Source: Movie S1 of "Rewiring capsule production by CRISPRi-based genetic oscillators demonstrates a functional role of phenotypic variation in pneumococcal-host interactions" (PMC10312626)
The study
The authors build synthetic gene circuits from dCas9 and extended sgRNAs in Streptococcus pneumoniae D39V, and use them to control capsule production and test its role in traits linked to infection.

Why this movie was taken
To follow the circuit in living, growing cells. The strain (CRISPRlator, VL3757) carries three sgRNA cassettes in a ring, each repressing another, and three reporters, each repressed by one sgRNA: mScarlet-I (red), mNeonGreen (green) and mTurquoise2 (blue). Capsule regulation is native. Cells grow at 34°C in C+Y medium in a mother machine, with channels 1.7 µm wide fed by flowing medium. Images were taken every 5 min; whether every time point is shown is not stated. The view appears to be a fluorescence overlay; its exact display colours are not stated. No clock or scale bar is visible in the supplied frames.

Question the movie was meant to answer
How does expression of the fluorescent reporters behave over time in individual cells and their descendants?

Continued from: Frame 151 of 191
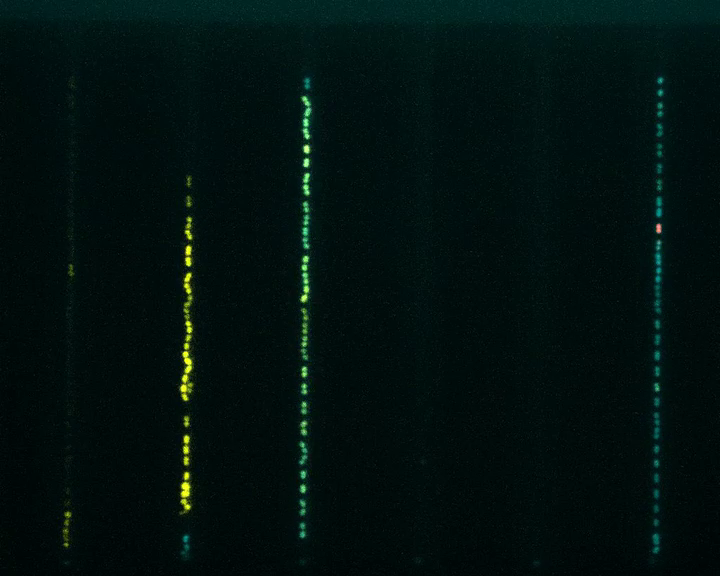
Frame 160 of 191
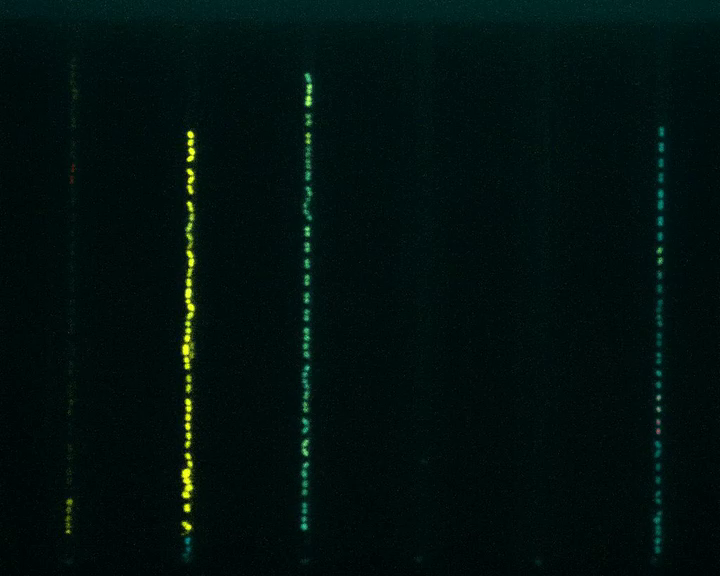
The ring is restarting its mScarlet-I phase in scattered pneumococci. In the last channel, growth carries the strong mScarlet-I doublet out before it could show a return to mNeonGreen. Deeper, separate mTurquoise2-rich relatives then gain mScarlet-I, so release recurs in this lineage on separate schedules. Another cell there turns relatively mNeonGreen-rich without an obvious mScarlet-I phase, so it may carry leftover protein or have leaky repression.

In the first channel, a few cells in the dark chain gain faint mScarlet-I. Earlier cells there passed through mScarlet-I and mNeonGreen, so this may be the first near-complete cycle, although mTurquoise2 never rose and mScarlet-I is weak. The chain grows about 1.7-fold by the time its landmark cell is lost. The much brighter third channel grows as fast, so dilution alone does not explain the darkness; weak synthesis, with all three promoters held low, is likelier.

The third channel's deep chain lengthens about 1.8-fold as mNeonGreen fades, and the balance shifts further to mTurquoise2, extending the handover. The second channel sheds its dim leaders, while its deep segment grows about 1.4-fold and stays mNeonGreen-bright, implying continued synthesis.

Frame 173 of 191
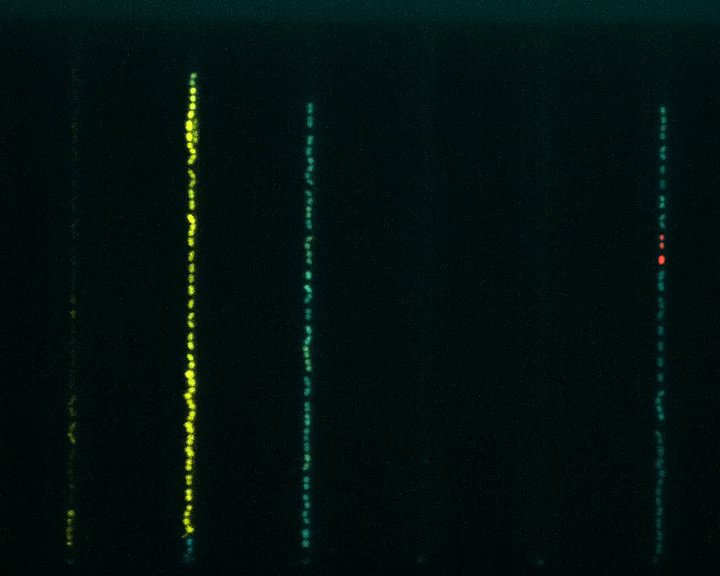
The third channel's pneumococci have almost completed the handover to mTurquoise2. Their deep chain lengthens a little over twofold while mNeonGreen fades to traces, and mTurquoise2 persists despite that dilution, so it is probably still being made. Together with earlier frames, this lineage has now shown mScarlet-I, mNeonGreen and mTurquoise2 in order, but no return to mScarlet-I.

In the last channel, one of the cells gaining mScarlet-I brightens strongly, then its nearest neighbours toward the opening follow, so derepression is staggered even within a touching group. This group hardly lengthens while the mTurquoise2-rich chain behind it grows about 2.3-fold. Poor dilution may therefore sharpen its brightness, and stress remains possible.

The second channel's chain also grows about 2.3-fold behind a landmark pair, yet stays strongly mNeonGreen-rich. Slow growth thus no longer explains its lag, though an inherited delay could.

The first channel's weak mScarlet-I cells leave before brightening. Behind them, a short group next to the arrested closed-end cells regains weak mNeonGreen and moves outward with growth. This is a new low-level mNeonGreen phase without an obvious mTurquoise2 phase before it, so the suspected cycle remains incomplete.

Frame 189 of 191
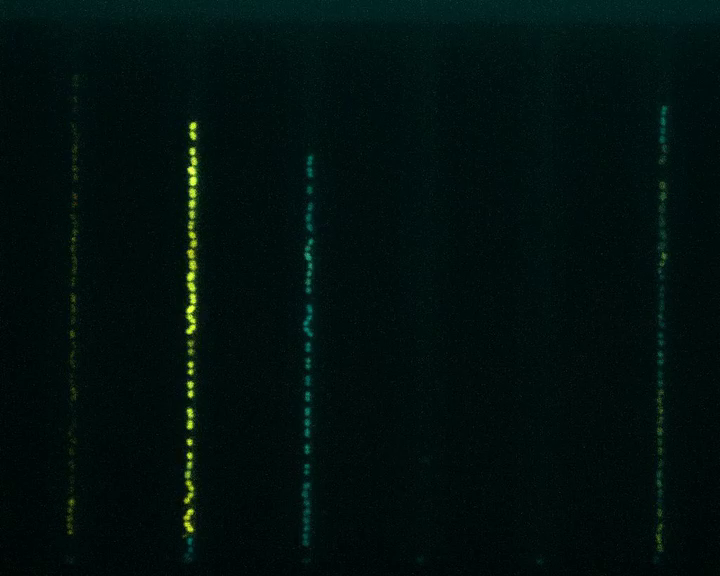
The last channel's relatives are now returning toward mNeonGreen, but not cleanly. The strong mScarlet-I group hardly multiplies as the chain behind it lengthens about 1.7-fold and pushes it out, still mScarlet-I-dominant. Many cells left behind then dim in mTurquoise2 and gain weak mNeonGreen. A rise against dilution implies new synthesis, so descent seems to run from mNeonGreen through mTurquoise2 back to mNeonGreen. These cells showed no obvious mScarlet-I phase; it may have been brief and diluted by growth, faint mScarlet-I may be hidden in the overlay, or repression may be leaky.

In the first channel, weak mNeonGreen spreads along the growing chain with traces of mScarlet-I, extending its low-amplitude return.

The third channel stays mTurquoise2-rich but dims, so synthesis may be slowing. Flow visibly bends its leading chain at the opening before it vanishes, directly supporting shedding by flow. The second channel sheds its leaders, and the chain behind a bright pair doubles while still mNeonGreen-rich. Its mNeonGreen now falls modestly as its mTurquoise2 roughly doubles against that growth, so this late lineage is probably starting its own handover to mTurquoise2.

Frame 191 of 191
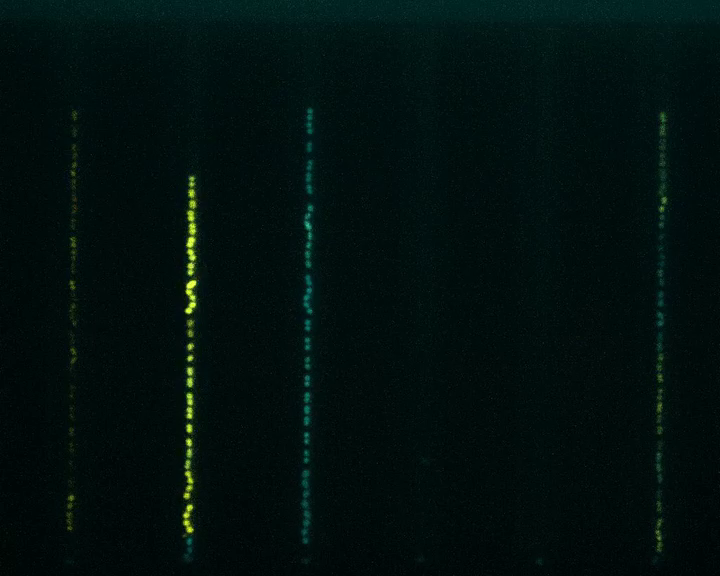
The pneumococci grow through this last short interval without visibly changing circuit state. In the last channel, the chain behind an mNeonGreen-bright landmark cell lengthens about 1.2-fold while its mixture of weak mNeonGreen and mTurquoise2 persists. The leading mTurquoise2-rich cells there are lost, so its more mNeonGreen-rich open end reflects shedding, not switching. The second channel also sheds leaders, while the rest stays mNeonGreen-rich with its recently risen mTurquoise2. In the third channel, a gap opens and closes within the mTurquoise2-rich chain, suggesting that its front slid as a loosely held fragment.

The lineages finish out of step: weakly mNeonGreen, mNeonGreen starting toward mTurquoise2, mTurquoise2, and mixed. Across the movie, where strong phases follow one another they usually keep one order, and relatives often share a phase, supporting ring-driven oscillation and inheritance of circuit state. The first channel's missing mTurquoise2 and the last channel's missing mScarlet-I are exceptions. Staggered switching within lineages limits synchrony, probably through noise in guide release and growth. No followed lineage shows an unambiguous full cycle through three strong phases, partly because switching cells are carried out first.

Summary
In each pneumococcus, three sgRNA cassettes repress one another in a ring through dCas9, and each reporter brightens when its guide lets go. Growth dilutes old mNeonGreen after shut-off: arrested cells at the first channel's closed end keep theirs for hours while growing relatives go dark. mScarlet-I fades faster than growth explains, so bleaching, turnover or display limits probably add to its loss. If every 5-min frame is shown, the movie spans about 15.8 h. The paper's other movie has a clock stepping 10 min per frame, so these times could be too short by half.

The lineages began mixed or in different states. mScarlet-I appeared in scattered cells by about 2.3 h (frame 28) and in many by 4.3 h (frame 52). By 7.8 h (frame 94) the first and third channels were mNeonGreen-rich, while the last was moving to mTurquoise2. The third channel followed by about 14.3 h (frame 173). The first faded almost to background by 11 h (frame 134), without a mTurquoise2 rise, then regained weak mNeonGreen from about 13.5 h. The second lagged, becoming mNeonGreen-rich around 9–11 h; only near the end did mTurquoise2 begin to rise. Growth, sudden slips and flow removed or moved cells, so some changes in a channel's appearance were not switching.

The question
The movie answers partly. Strong phases usually follow one order: mTurquoise2, mScarlet-I, mNeonGreen, then mTurquoise2. The third channel shows mScarlet-I to mNeonGreen to mTurquoise2 best (frames 52, 76–94, 134–173). Descendants largely inherit their relatives' state: an mNeonGreen-bright segment and its mTurquoise2-rich neighbours keep their border through division (frames 134–147). Synchrony is imperfect, because touching relatives switch separately (frames 28, 151, 173), and channels end in different phases (frame 191). This supports ring-driven oscillation with inherited phase. It does not establish a period, because no followed lineage shows an unambiguous full cycle of three strong phases. The paper's other movie shows deep cells returning to the same reporter in this order after roughly 10–12 h by its clock, near the 10–12 h of the E. coli CRISPRlator (PMC7265303). Longer recordings with separate reporter channels would be needed here.

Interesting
1. The last channel's deep descendants pass from mTurquoise2 to mNeonGreen without an obvious mScarlet-I phase twice (frames 14–60 and 151–189). The ring may have skipped a step, leaked, or made mScarlet-I too briefly to see. Confidence is moderate; tracking single lineages in unmixed channels, with guide levels measured, would test this.

2. The second channel's lineage stays mNeonGreen-bright for several hours despite more than one doubling (frames 134–191), so synthesis must continue. Between about frames 176 and 191 its mTurquoise2 roughly doubles while mNeonGreen falls by about a quarter, so a delayed ring is likelier than a broken one. Confidence is high for continued synthesis, moderate for the late handover; following these cells longer would settle it.

3. Some strongly bright cells hardly multiply while neighbours do (second channel, frames 76–108; last channel's mScarlet-I group, frames 173–189). Slow growth could concentrate reporter, or expression could burden cells. Confidence is moderate for the association, since only a few groups show it. Changing growth rate independently, using reporter-free rings, and staining for damage would separate cause from effect.

